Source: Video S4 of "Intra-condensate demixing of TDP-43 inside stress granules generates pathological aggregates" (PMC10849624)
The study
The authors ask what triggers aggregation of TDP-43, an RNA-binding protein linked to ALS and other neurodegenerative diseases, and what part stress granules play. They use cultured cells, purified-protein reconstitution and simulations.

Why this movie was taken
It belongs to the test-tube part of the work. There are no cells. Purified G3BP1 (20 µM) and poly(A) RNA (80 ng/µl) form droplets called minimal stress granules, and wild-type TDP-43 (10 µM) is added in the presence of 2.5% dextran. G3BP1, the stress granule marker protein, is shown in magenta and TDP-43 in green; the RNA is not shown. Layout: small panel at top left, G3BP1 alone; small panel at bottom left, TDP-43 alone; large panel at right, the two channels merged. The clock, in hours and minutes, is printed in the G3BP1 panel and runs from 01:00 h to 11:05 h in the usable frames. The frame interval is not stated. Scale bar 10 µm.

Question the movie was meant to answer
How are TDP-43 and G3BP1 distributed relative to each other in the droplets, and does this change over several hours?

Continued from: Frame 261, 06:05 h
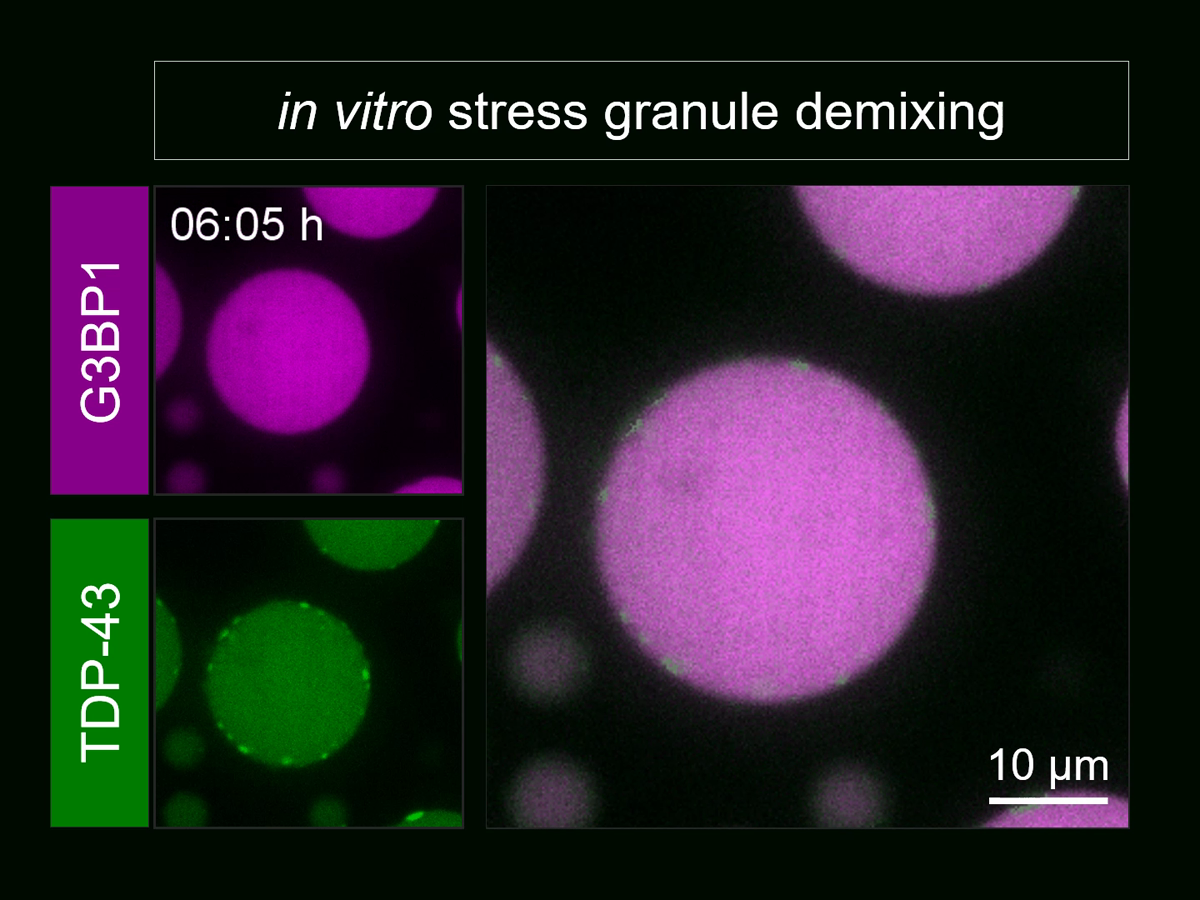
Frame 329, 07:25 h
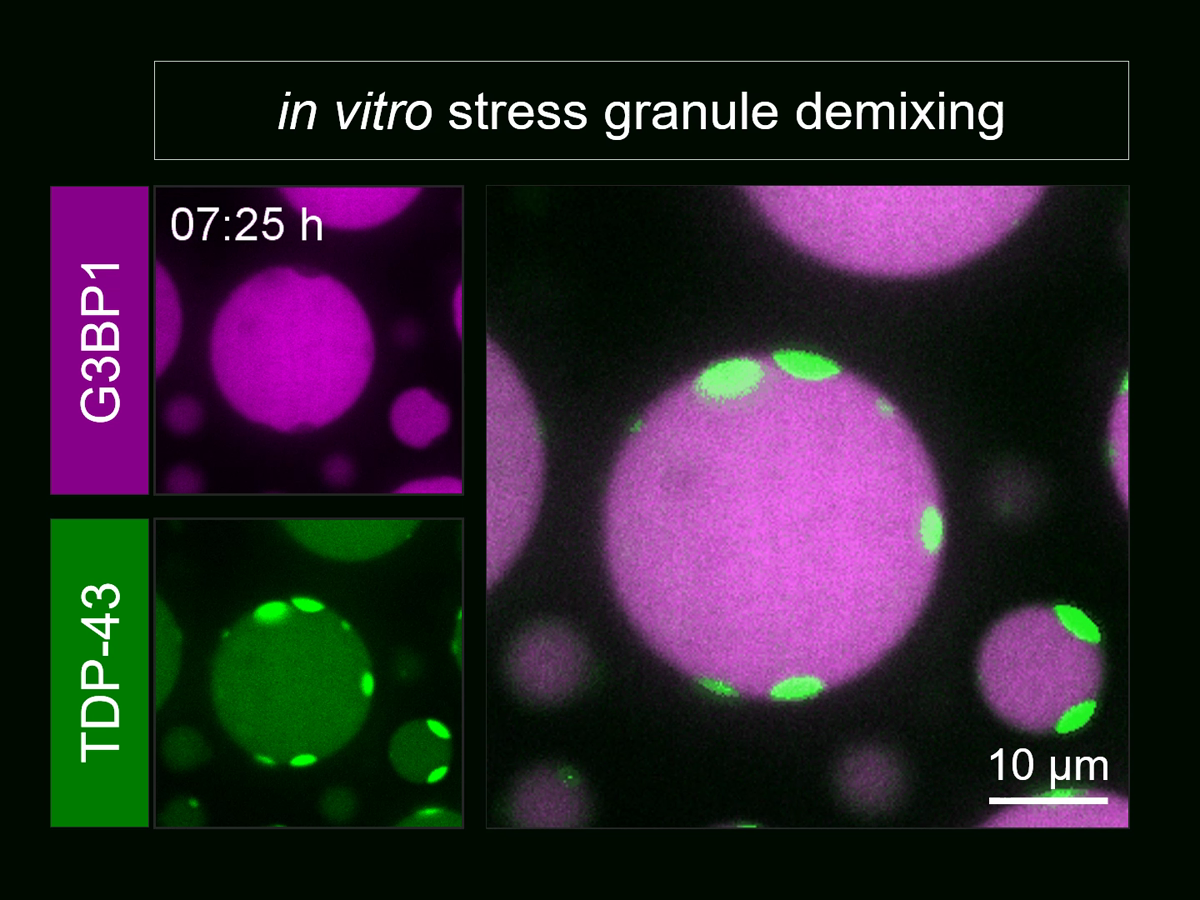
TDP-43 is gathering into fewer, larger G3BP1-poor lenses, so demixing has moved from scattered rim specks to a well-developed surface phase. On the large droplet, which stays near 29 µm, more than a dozen specks give way to a handful of lenses, the longest about 6 to 7 µm. Lenses appear to merge: at 07:00 one at the rim lies beside an older, paler one, at 07:05 they touch, and by 07:10 there is one smooth lens of about 7 by 4 µm, close to their summed area. They could be overlapping in depth, but the single smooth outline makes fusion likely, which would mean the TDP-43 phase flows within about 10 minutes. A smaller neighbour seems to join a lens in the same way at 06:40. Small patches may also lose TDP-43 to large ones, and some abrupt appearances may be rotation into focus.

G3BP1 dips inward beneath the lenses, so they displace scaffold, and their smooth outlines indicate partial wetting. A 10 µm droplet that comes into view by 06:50 carries two, which shift closer together without merging by 07:25.

TDP-43 remains inside the large droplet, but its interior signal has begun to slip, by about 4% since 06:05, while G3BP1 has not fallen. The interior is thus probably starting to feed the lenses, though separation is far from complete.

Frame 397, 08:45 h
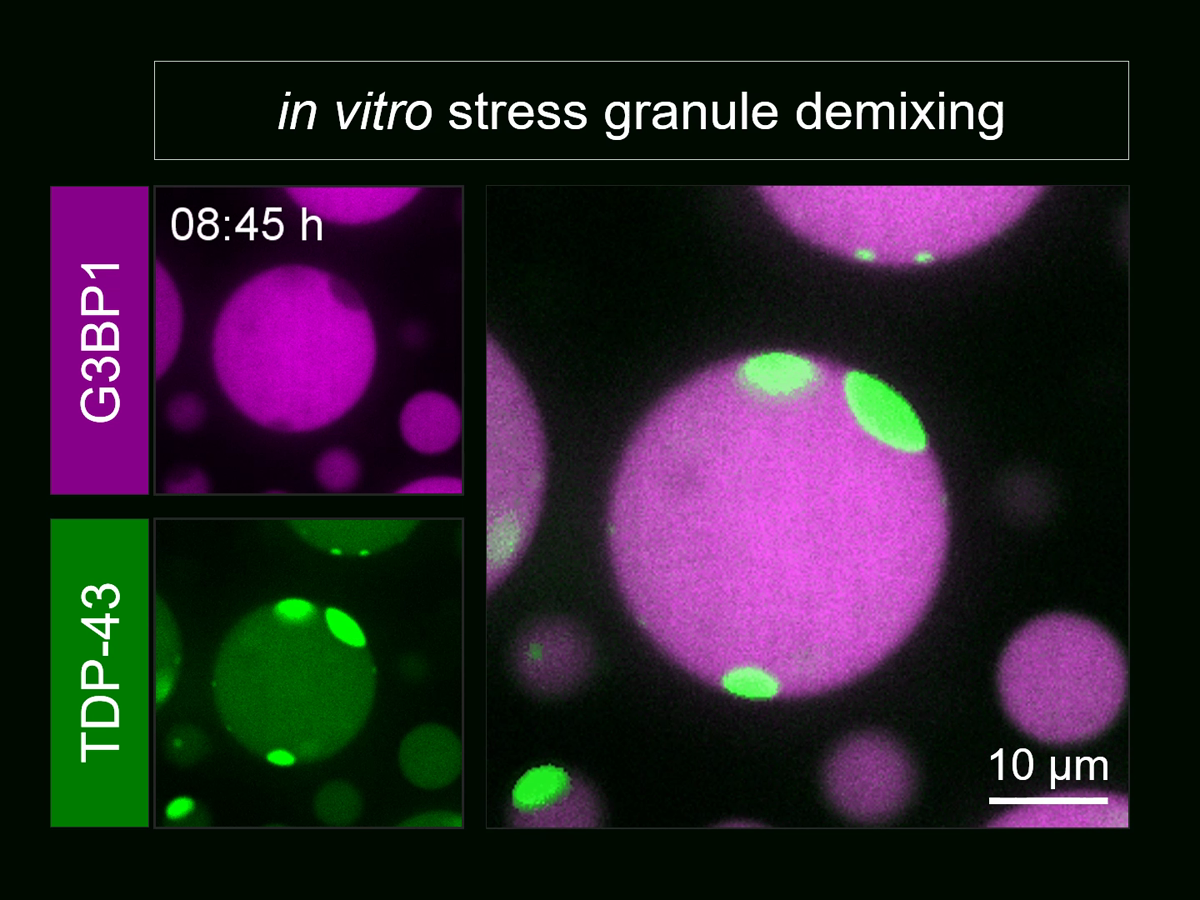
TDP-43 lenses are still growing at the surface of a scaffold that no longer changes size, and the interior is losing TDP-43. On the large droplet, still about 29 to 30 µm, the clearest lens lengthens from about 6 to 9 µm and thickens as it moves along the rim. The gain is spread over several frames. Over the same 80 minutes the droplet's interior TDP-43 signal falls by about a tenth while G3BP1 does not fall, and a neighbouring droplet and the small right-hand one show the same decline. The interior therefore probably supplies the lens, although tilt through the focal plane could add to its apparent growth, and slow bleaching of the TDP-43 label could add to the loss. No merger of large lenses is seen. G3BP1 is much dimmer within this lens, but its faint remaining signal could be blur from scaffold above or below.

Neighbouring lenses move by different amounts, which favours sliding, although three-dimensional rotation could contribute. Some lenses come and go within 15 to 45 minutes, and the caps of the small right-hand droplet fade in place to faint traces by 08:05, more likely by leaving focus than by dissolving. Patch counts in one plane are therefore weak evidence that specks are consumed. Interiors still retain most of their TDP-43, so demixing remains partial.

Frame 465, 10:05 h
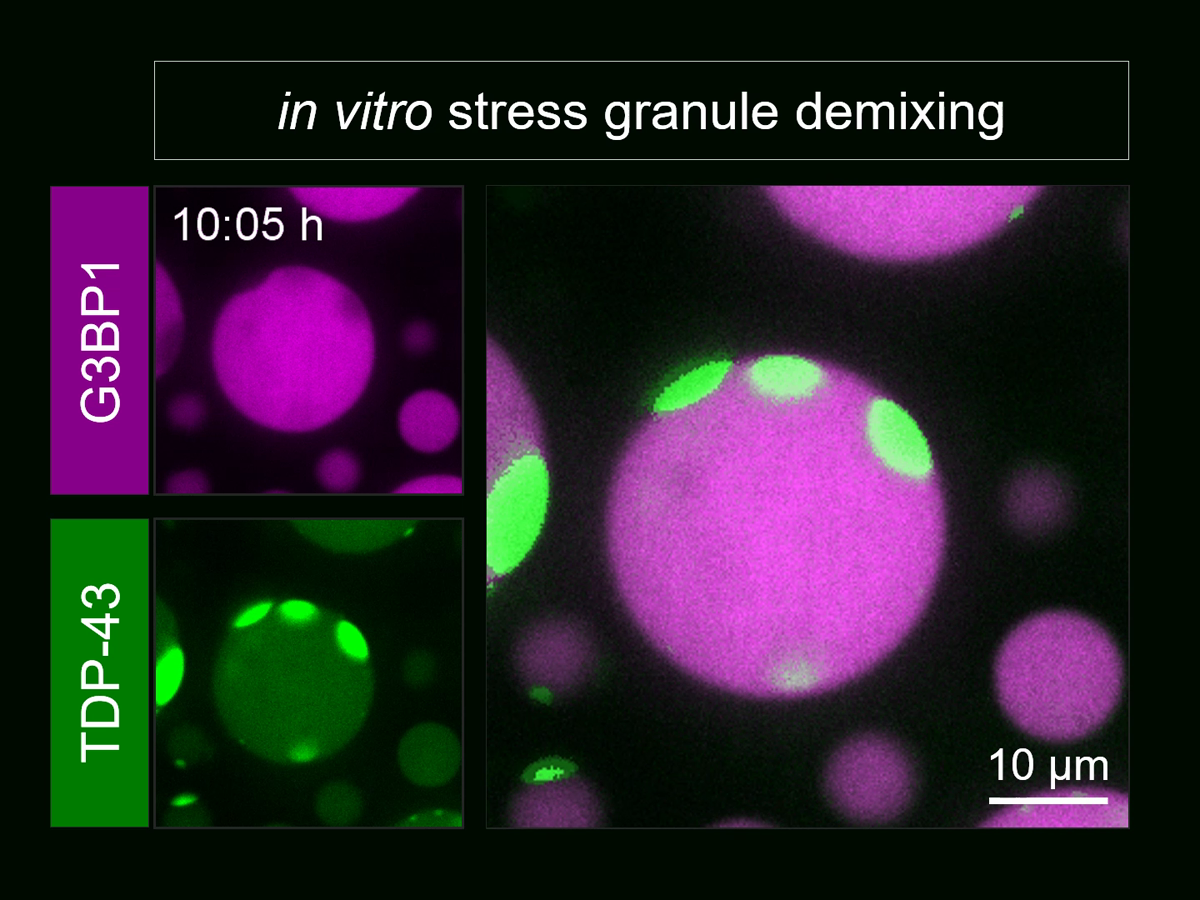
TDP-43 lenses are moving over, and still enlarging on, a scaffold that has stopped coarsening. On the large droplet, still 29 to 30 µm across, the lenses move independently. One appears at the left margin by 09:20, shifts inward, pales and fades by 10:00, while the top lens hardly moves and the right one drifts slowly. Rigid rotation alone cannot explain this, so sliding is now better supported.

Several lenses first show at or beyond the rim, then move inward and pale. That suggests a shared direction through the focal plane, perhaps settling of a denser phase. The right lens has shortened from about 9 to 7.5 µm, so its earlier lengthening may partly have been passage through the plane. On the left-edge droplet the opposite happens: a bright lens enters beside an older pale patch by 09:10, the patch is no longer separate by about 09:50, and the lens reaches about 11 µm. It probably grew partly by absorbing its neighbour, though more of it may also have come into focus.

A lens newly visible from 09:50 lengthens to about 9 µm in a clear G3BP1 notch close to the top lens, without merging. Interior TDP-43 in the large droplet has dropped by another tenth or so and is now about a fifth below its level just after the three-way fusion, while G3BP1 has not fallen. The scaffold is probably being drained into the lenses, but demixing remains partial.

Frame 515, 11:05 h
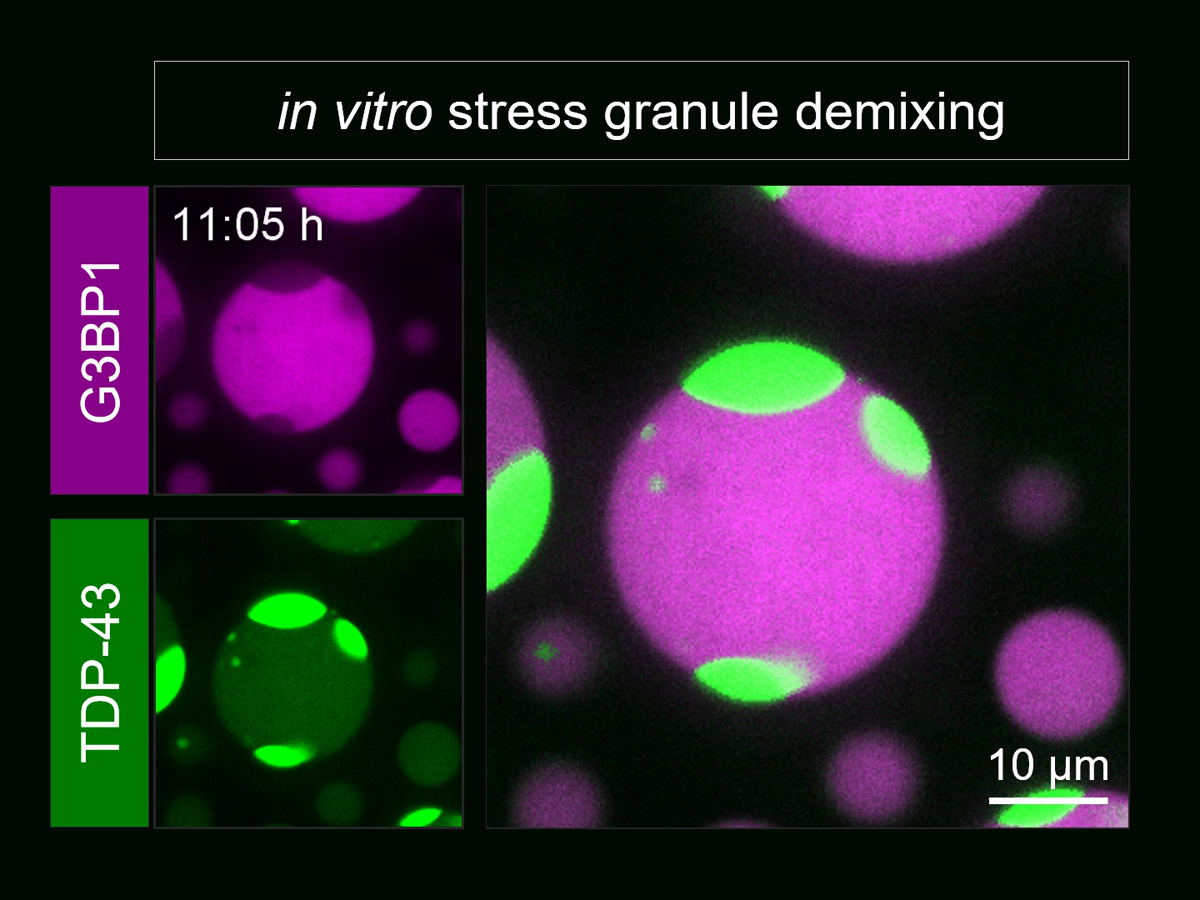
TDP-43 lenses now fuse in full view, the clearest evidence that the demixed phase still flows at 10 to 11 h. On the large droplet, the two upper lenses join by 10:20 and form one bean-shaped body about 16 µm long by 10:30. By 10:55 its inward-curving inner edge has bulged out, giving a symmetric lens that measures about 14 by 6.5 µm at 11:05 and sits in a deep G3BP1 notch. This rounding takes about half an hour, whereas much larger scaffold droplets relaxed within 5 minutes, so TDP-43 contacts probably make a more viscous phase, though low interfacial tension or slow entry into the focal plane could contribute.

The fused lens is bigger than the two visible sections explain. A pale, out-of-focus patch that drifts toward the left lens from 10:10 touches it by 10:25 and is continuous with the bean by 10:35, so three patches probably joined.

At the lower margin, a lens arriving by 10:40 widens beside a paler one and meets or overlaps it by 11:00. The right lens barely changes.

Interior TDP-43 keeps falling and is now about a quarter below its level just after the three-way fusion, while G3BP1 has risen slightly. Interiors of other droplets dim too, so the loss is not a local focus effect. It fits TDP-43 leaving the scaffold for the lenses, but much remains and demixing is still partial.

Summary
Multivalent G3BP1–RNA binding builds a liquid scaffold that concentrates TDP-43 as a client. At 01:00 h both proteins fill the same droplets evenly. The scaffold coarsens by fusion, for example when a pair becomes one sphere by 03:05 h, while TDP-43 stays mixed for more than three and a half hours apart from an isolated speck on one droplet's surface (02:35 to 03:45 h). Between about 04:40 and 05:40 h, TDP-43-rich, G3BP1-poor patches appear on most droplet surfaces, probably because TDP-43 self-contacts begin to outcompete mixing. At 06:05 h three droplets merge into one of about 29 µm, so the scaffold still flows while carrying the new phase. By 07:25 h scattered specks have given way to fewer, larger lenses, helped by probable mergers such as one at 07:00 to 07:10 h. Two large lenses join by 10:20 h and round into one about 14 µm long by 11:05 h, so the TDP-43 phase also flows. As the lenses grow, TDP-43 signal inside the large droplet falls steadily, by about a quarter from 06:05 to 11:05 h, while G3BP1 does not fall, as expected if the interior feeds the lenses. The movie cannot show whether the lenses later solidify.

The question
The movie answers this clearly for distribution. TDP-43 and G3BP1 begin mixed and then separate. They share even droplets at 01:00 and 03:05 h; at 06:00 h TDP-43 patches stud the rims; at 07:25 h G3BP1 is notched beneath the lenses; and at 11:05 h large TDP-43 lenses sit in deep G3BP1 notches over interiors that have lost part of their TDP-43. Demixing is partial, because TDP-43 signal remains in the scaffold, and the lenses stay attached at its surface. The movie answers the mechanism only weakly: it does not show what triggers separation or whether patches form in place or arrive from solution. Nor does it give the total TDP-43 moved, since one plane shows only part of each droplet and the lenses saturate the display.

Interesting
1. Patches spread over most droplets within about an hour, after a lag of more than three and a half hours with only one isolated speck. Shared timing could mean a slow chemical change, such as TDP-43 oxidation, rather than chance nucleation. Some spread may be delivery by fusion, since several patches appear as a droplet jumps in size. In other work, G3BP1–poly(A) condensates generate reactive oxygen without enzymes, and in cells disabling peroxiredoxins or thioredoxin reductase promotes TDP-43 demixing [PMC13738541]. The timing is fairly secure, the cause here a guess. Varying reductant or mutating cysteines would test it.

2. Resolved TDP-43 patches first appear at the surface and remain partly wetting lenses. The interface may lower the nucleation barrier, as it promotes fibril formation in hnRNPA1 condensates [PMC10533390], or capture clusters formed elsewhere. I am confident of the location but not the origin. Fast three-dimensional imaging, and adding differently labelled TDP-43 late, could separate these.

3. The large fused lens rounds over about half an hour, while larger scaffold droplets relax within 5 minutes. TDP-43 may form a more viscous phase, though low interfacial tension or focal drift could contribute. An earlier pair of smaller lenses seemed to merge in about 10 minutes, so size alone could explain the later slowness and hardening is not shown. I am moderately sure of the slowness. FRAP and optical-tweezer fusion at successive ages, with mutants weakening C-terminal contacts, would test it.

